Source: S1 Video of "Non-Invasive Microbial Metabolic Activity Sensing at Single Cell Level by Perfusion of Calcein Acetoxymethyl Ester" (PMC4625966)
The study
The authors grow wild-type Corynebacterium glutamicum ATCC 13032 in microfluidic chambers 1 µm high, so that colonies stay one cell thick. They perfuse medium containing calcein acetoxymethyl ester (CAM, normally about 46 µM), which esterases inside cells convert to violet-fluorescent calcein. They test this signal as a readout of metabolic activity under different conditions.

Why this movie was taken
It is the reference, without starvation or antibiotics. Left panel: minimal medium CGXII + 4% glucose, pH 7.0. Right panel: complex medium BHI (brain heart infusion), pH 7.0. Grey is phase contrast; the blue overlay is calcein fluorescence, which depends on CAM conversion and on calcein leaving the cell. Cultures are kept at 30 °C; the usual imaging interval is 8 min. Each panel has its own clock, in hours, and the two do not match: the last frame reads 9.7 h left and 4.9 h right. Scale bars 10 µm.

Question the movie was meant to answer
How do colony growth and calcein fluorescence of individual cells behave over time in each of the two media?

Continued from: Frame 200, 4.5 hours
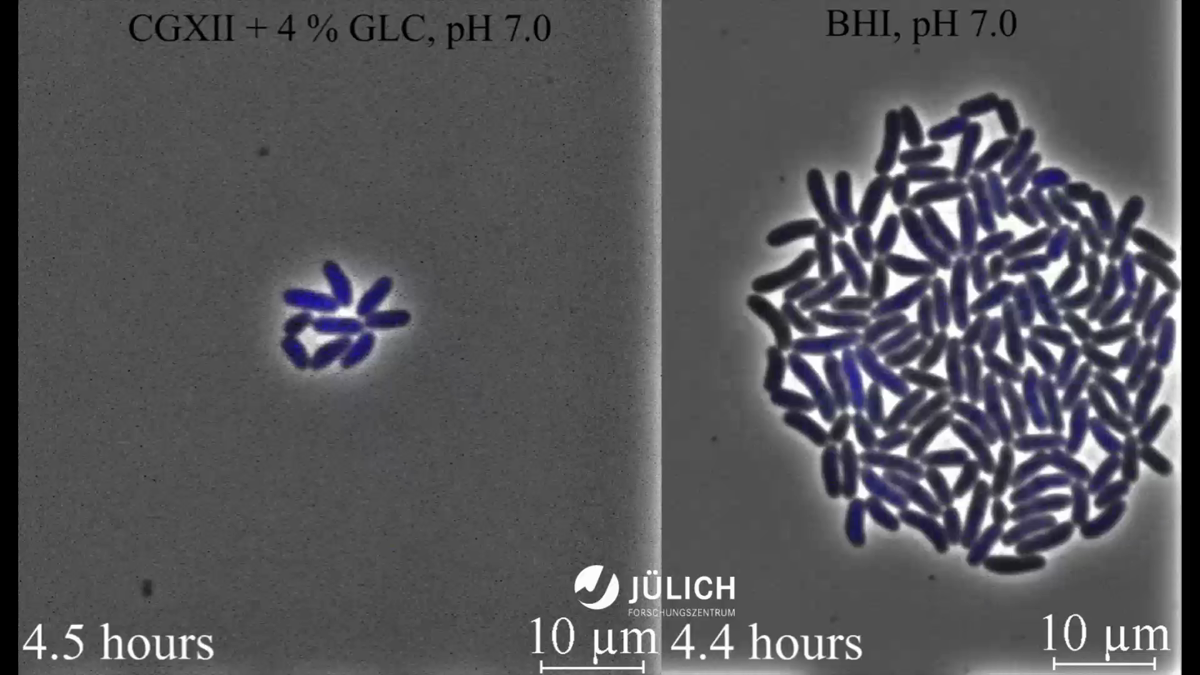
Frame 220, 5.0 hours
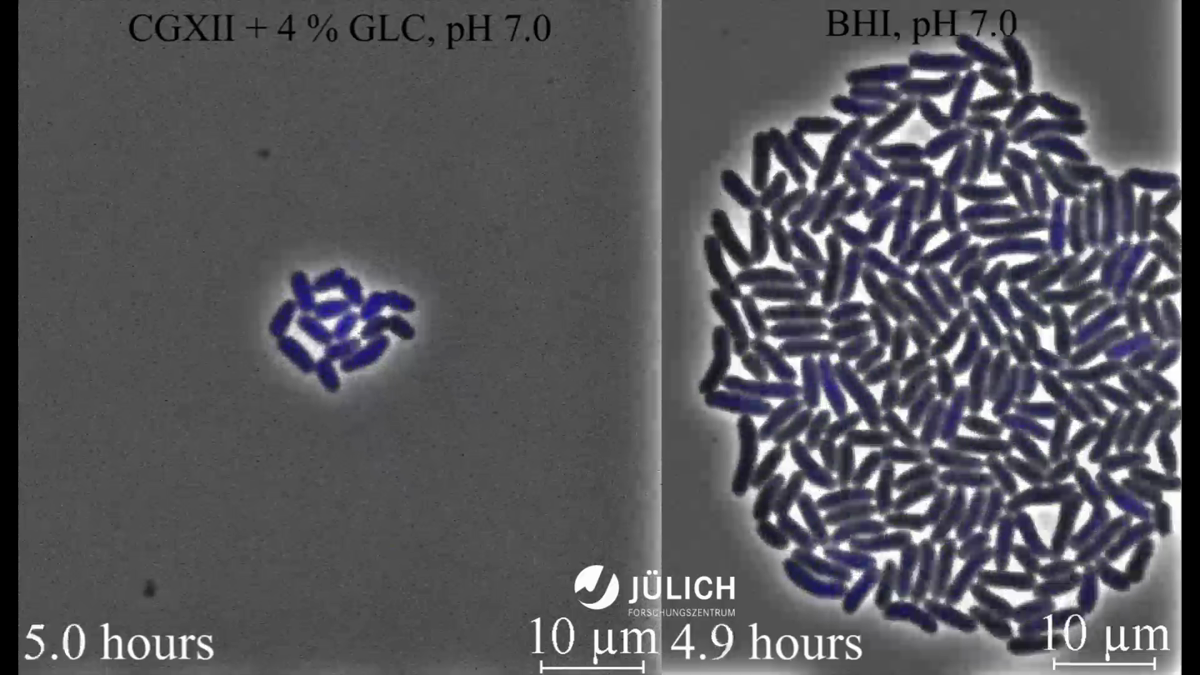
The BHI colony keeps growing to its last clock time. Its visible area rises roughly 1.5-fold in half an hour, slightly less than a 45-minute doubling predicts, but cells reaching the chamber wall side now leave the view, so this does not show real slowing. Inner rods increasingly line up in parallel stacks, as expected when snapping daughters fold alongside each other and crowding aligns them.

Calcein dims by about a quarter among the inner BHI cells while the rim stays low, so the contrast between rim and interior almost disappears. The brightest lower-left cell divides by 4.5 h and its apparent descendants are dimmer, though still above their neighbours. A separate rim group lower down becomes several side-by-side bright rods by 4.5 h and stays bright to 4.9 h. They are probably sisters, which supports inherited differences in CAM handling and further weakens position as the sole cause.

The glucose colony goes from about nine cells to around fourteen: upper-left, central and lower cells snap by 4.8 h, the other upper and right-hand ones by 5.0 h, about 1.3 h after their birth. Most keep stronger calcein than BHI cells, though a right-hand pair stays dark while dividing.

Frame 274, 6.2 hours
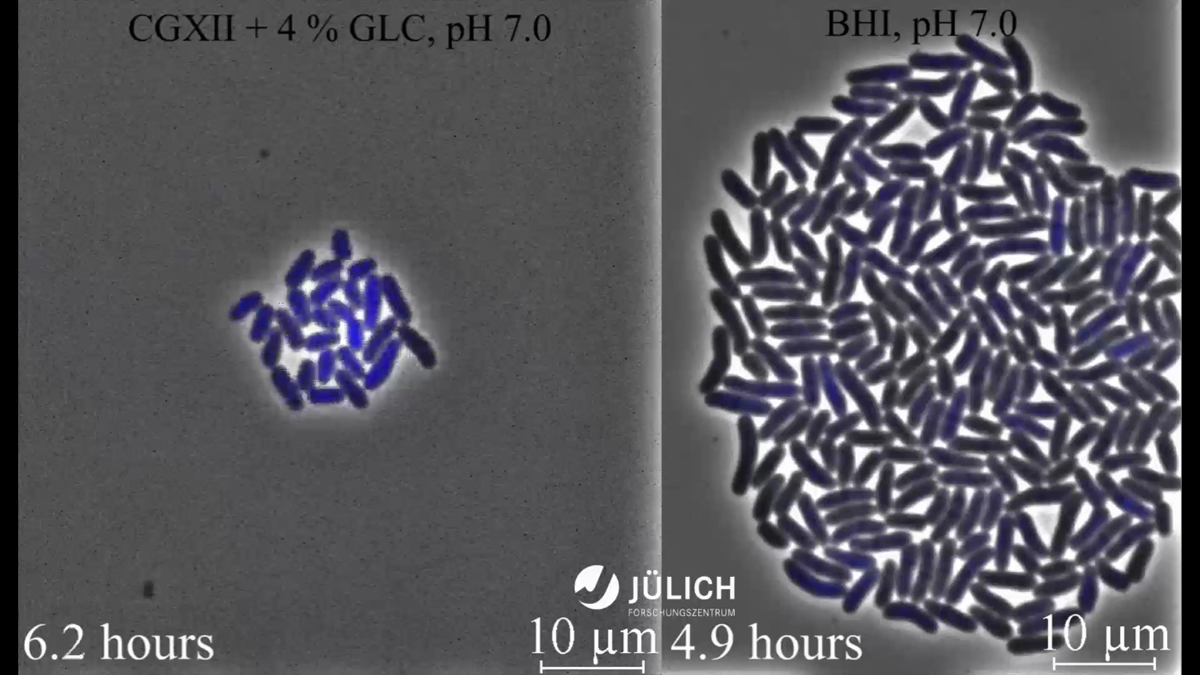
The glucose colony completes most of another division round, going from about 14 to roughly 25 cells in 1.2 h, so its cycle holds near 1.3-1.4 h. Snaps are staggered: a lower-right rod hinges by 5.2 h, a left rim rod by 5.6 h, throwing one daughter outward, then others until a cluster of mainly upper and inner divisions by 6.2 h. As in BHI, small timing differences are eroding synchrony.

Calcein rises in several inner cells, most clearly in a central rod that brightens while lengthening. CAM conversion there must be outpacing dilution and loss, unless neighbours' light adds to it. Rim cells are generally dimmer, so position may contribute after all. In the dark right-hand pair, the outer cell stays dark as it lengthens while its inner partner looks brighter, so inheritance of the dark state seems incomplete.

The BHI record has ended at 4.9 h, so its stillness says nothing about growth.

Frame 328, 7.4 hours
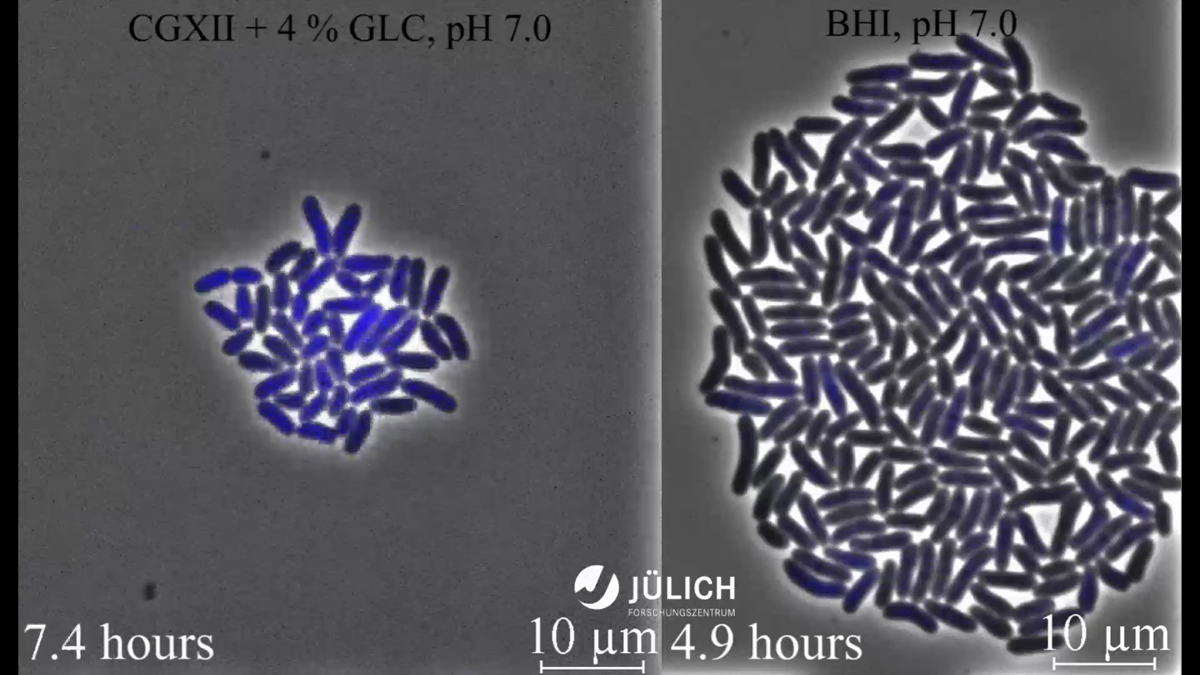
The glucose colony completes another doubling, from about 25 to nearly 50 cells in 1.2 h, so growth holds near its 1.3 h cycle without visible slowing. Divisions remain staggered. The dark right-hand rim cell snaps by 6.5 h, and two parallel left rim rods snap almost together at 6.9-7.0 h, swinging their daughters into an open arc that later spreads. The V at the colony top opens differently: its arms are probably sisters from a rim rod that had already snapped by 6.2 h, and the second arm swings upright only at 6.6-6.9 h, as neighbours shift. A V can thus take shape well after the division that made it, because the shared pole still acts as a hinge.

Calcein stays high overall but uneven. The left rim rods brighten before dividing and their daughters stay fairly bright, weakening my suggestion that rim position explains dimness. Both daughters of the dark cell start dark, recovering slightly at most by 7.4 h, while several parallel inner rods, probably related to the earlier bright central cell, are brightest. Partial inheritance of CAM uptake, esterase or export levels would fit both. Dim cells still divide, so calcein is not tracking growth here.

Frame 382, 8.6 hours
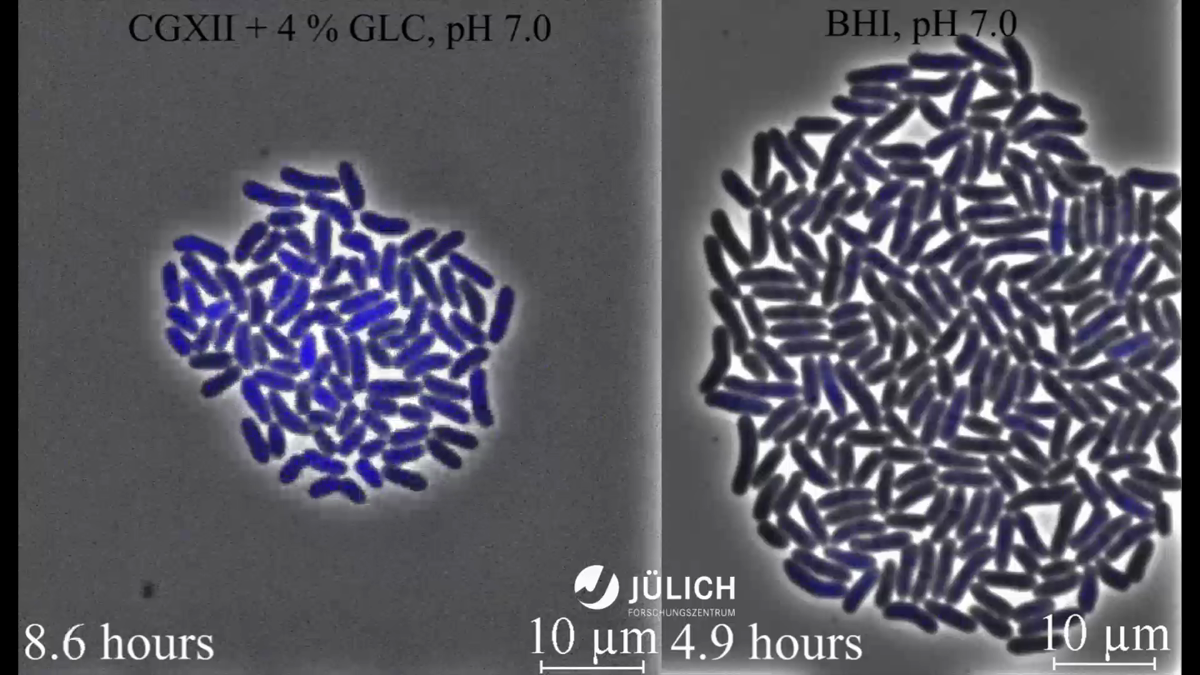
The glucose colony nearly doubles again, from almost 50 to some 90-95 cells, so its 1.3 h cycle still holds and the one-cell-thick sheet is not yet limiting growth. Both arms of the top V snap by 7.6 h, as does the long lower-right rod; the dark right-hand pair follows by 7.7 h, one daughter swinging outward. Lower-left and lower-right rim cells snap by about 8.0 h, and bottom rim cells hinge by 8.6 h. Between these snaps the daughters lengthen and are pushed together, closing indentations in the rim and rounding the colony, much as BHI did at a similar cell number.

Calcein stays higher than in most BHI cells, and its colony average is nearly constant, so conversion balances dilution and loss overall. A central rod remains among the brightest until 8.4 h, then loses much of its lead, while another inner cell brightens from about 8.2 h. Right-hand rim cells stay relatively dark, then appear to recover partly by 8.6 h. Brightness thus shifts within about one generation, so any inherited difference in CAM uptake, hydrolysis or calcein export is probably temporary, less durable than I implied.

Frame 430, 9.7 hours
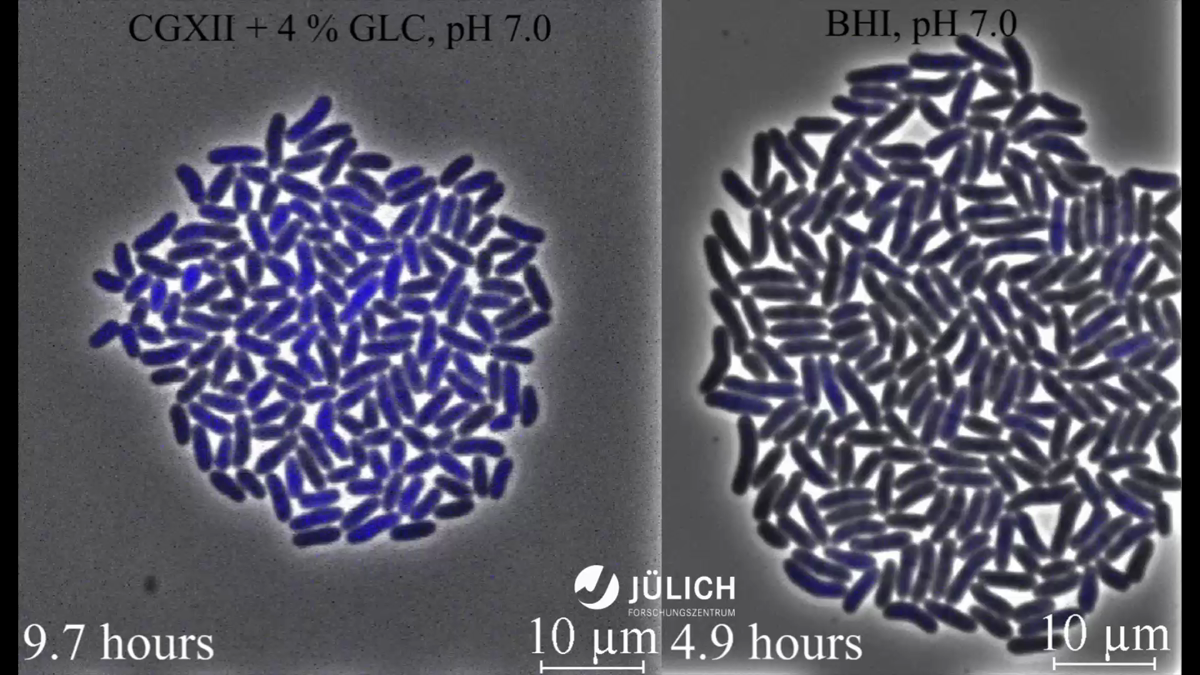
The glucose colony keeps growing exponentially to the end of its record, from 90-95 to roughly 170 cells. Its area rises about 1.7-fold in 1.1 h, as a 1.3-1.4 h cycle predicts, so neither crowding nor nutrient supply visibly limits it. Divisions stay staggered: several top and bottom rim cells snap by 8.8 h, one top daughter swinging outward as a spur, and more follow at the right and left rim, leaving short daughters at the left tip by 9.7 h.

Calcein dims by about a tenth on average while growth continues, so dilution plus loss now slightly outpaces CAM conversion. The brightest central rod loses its lead by about 8.9 h, whereas a neighbouring inner group, probably one lineage, contains bright cells to the end. Right-hand rim cells are dim again by 9.2 h, so the recovery I suggested did not last.

Across the movie, faster-growing BHI cells show less calcein, as expected from dilution or export, though display scaling may differ. Yet the glucose founders lost calcein while growing slowest, and their descendants later stayed level while growing faster. Calcein therefore does not simply track growth rate.

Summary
*Corynebacterium glutamicum* elongates, builds a septum and snaps into V-shaped daughters, which push one another into a one-cell-thick sheet. Intracellular esterases convert CAM to calcein, so brightness balances CAM uptake and hydrolysis against export, leakage, dilution and possibly bleaching.

In BHI, two cells divided at about 0.2-0.3 h, then every 40-50 minutes. They became about 16 cells near 1.8 h, 140 by 4.2 h and roughly 250 in view by 4.9 h, when the record ended and some cells were leaving the field. Calcein fell from the first hour to a minimum at 3.6-3.8 h, jumped by half in one step at 4.0 h, then dimmed again.

On glucose, the founders first divided at about 1.8 and 2.3 h. Their descendants later doubled about every 1.3 h, from nine cells at 4.4 h to 25 at 6.2 h and 170 at 9.7 h. Calcein fell by about 40% in the first 0.8 h, dipped again near 2.4 h, recovered by 2.9 h, fell by a third around 3.3-3.8 h, then slowly rose to a plateau at 7.3-8.8 h and dimmed slightly at the end. In both media, early synchrony faded, and neither colony visibly slowed.

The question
The movie answers growth clearly and fluorescence partly. Both colonies grow exponentially once under way, roughly 1.7 times faster in BHI. Published cultures also grow faster in BHI than on glucose alone (PMC6123352). All founders are calcein-positive at 0.0 h and dim within the first hour. BHI cells then become dim and mixed, some nearly dark, whereas most glucose cells retain signal, also unevenly.

Dim cells elongate and divide, so low calcein does not mean inactivity. Later work from the method's developers describes moderate fluorescence in growing *C. glutamicum*, from partial calcein efflux, and stronger fluorescence in cells with reduced metabolism (PMC5007472). A companion movie agrees: a glucose colony brightens by about half within roughly half an hour of losing its carbon source. The present movie cannot separate hydrolysis from uptake, export or dilution. Display scaling may differ, so brightness comparisons between media are tentative; one colony per medium leaves variation between colonies unknown.

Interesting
First, the founders start bright and then dim in both media. On glucose the early loss, about 40% by 0.8 h with only about 20% growth in area, exceeds dilution. Founders at pH 7.4 in BHI and on glucose in companion movies also dim. They may start with low export and resume it as growth begins. Growth on glucose also starts slowly: cell area first doubles in about 2.5 h, against 1.3-1.4 h late in the record. Confidence is moderate for the dimming, low for export as its cause. Exporter mutants and an unexposed dye control for bleaching would test it.

Second, bright and dark states sometimes run in apparent families: the bright lower-left BHI rim rods (4.5-4.9 h) and the dark right-hand glucose cells (from 4.4 h). Levels of exporter or esterase, or envelope permeability, may be partly inherited for about a generation. Confidence is moderate, because lineages were not tracked rigorously. Lineage correlations would test it.

Third, rim cells are often dimmer than inner cells, by about a third at 9.7 h on glucose, although fresh CAM should reach them first. In BHI this contrast almost vanished by 4.9 h. Light in the gaps between cells also rises inward, so neighbours' light may explain much of it; faster washout of calcein at the rim is the alternative. Confidence in a biological cause is low. Confocal imaging, a constitutive non-CAM fluorophore and varied flow rates would distinguish these.

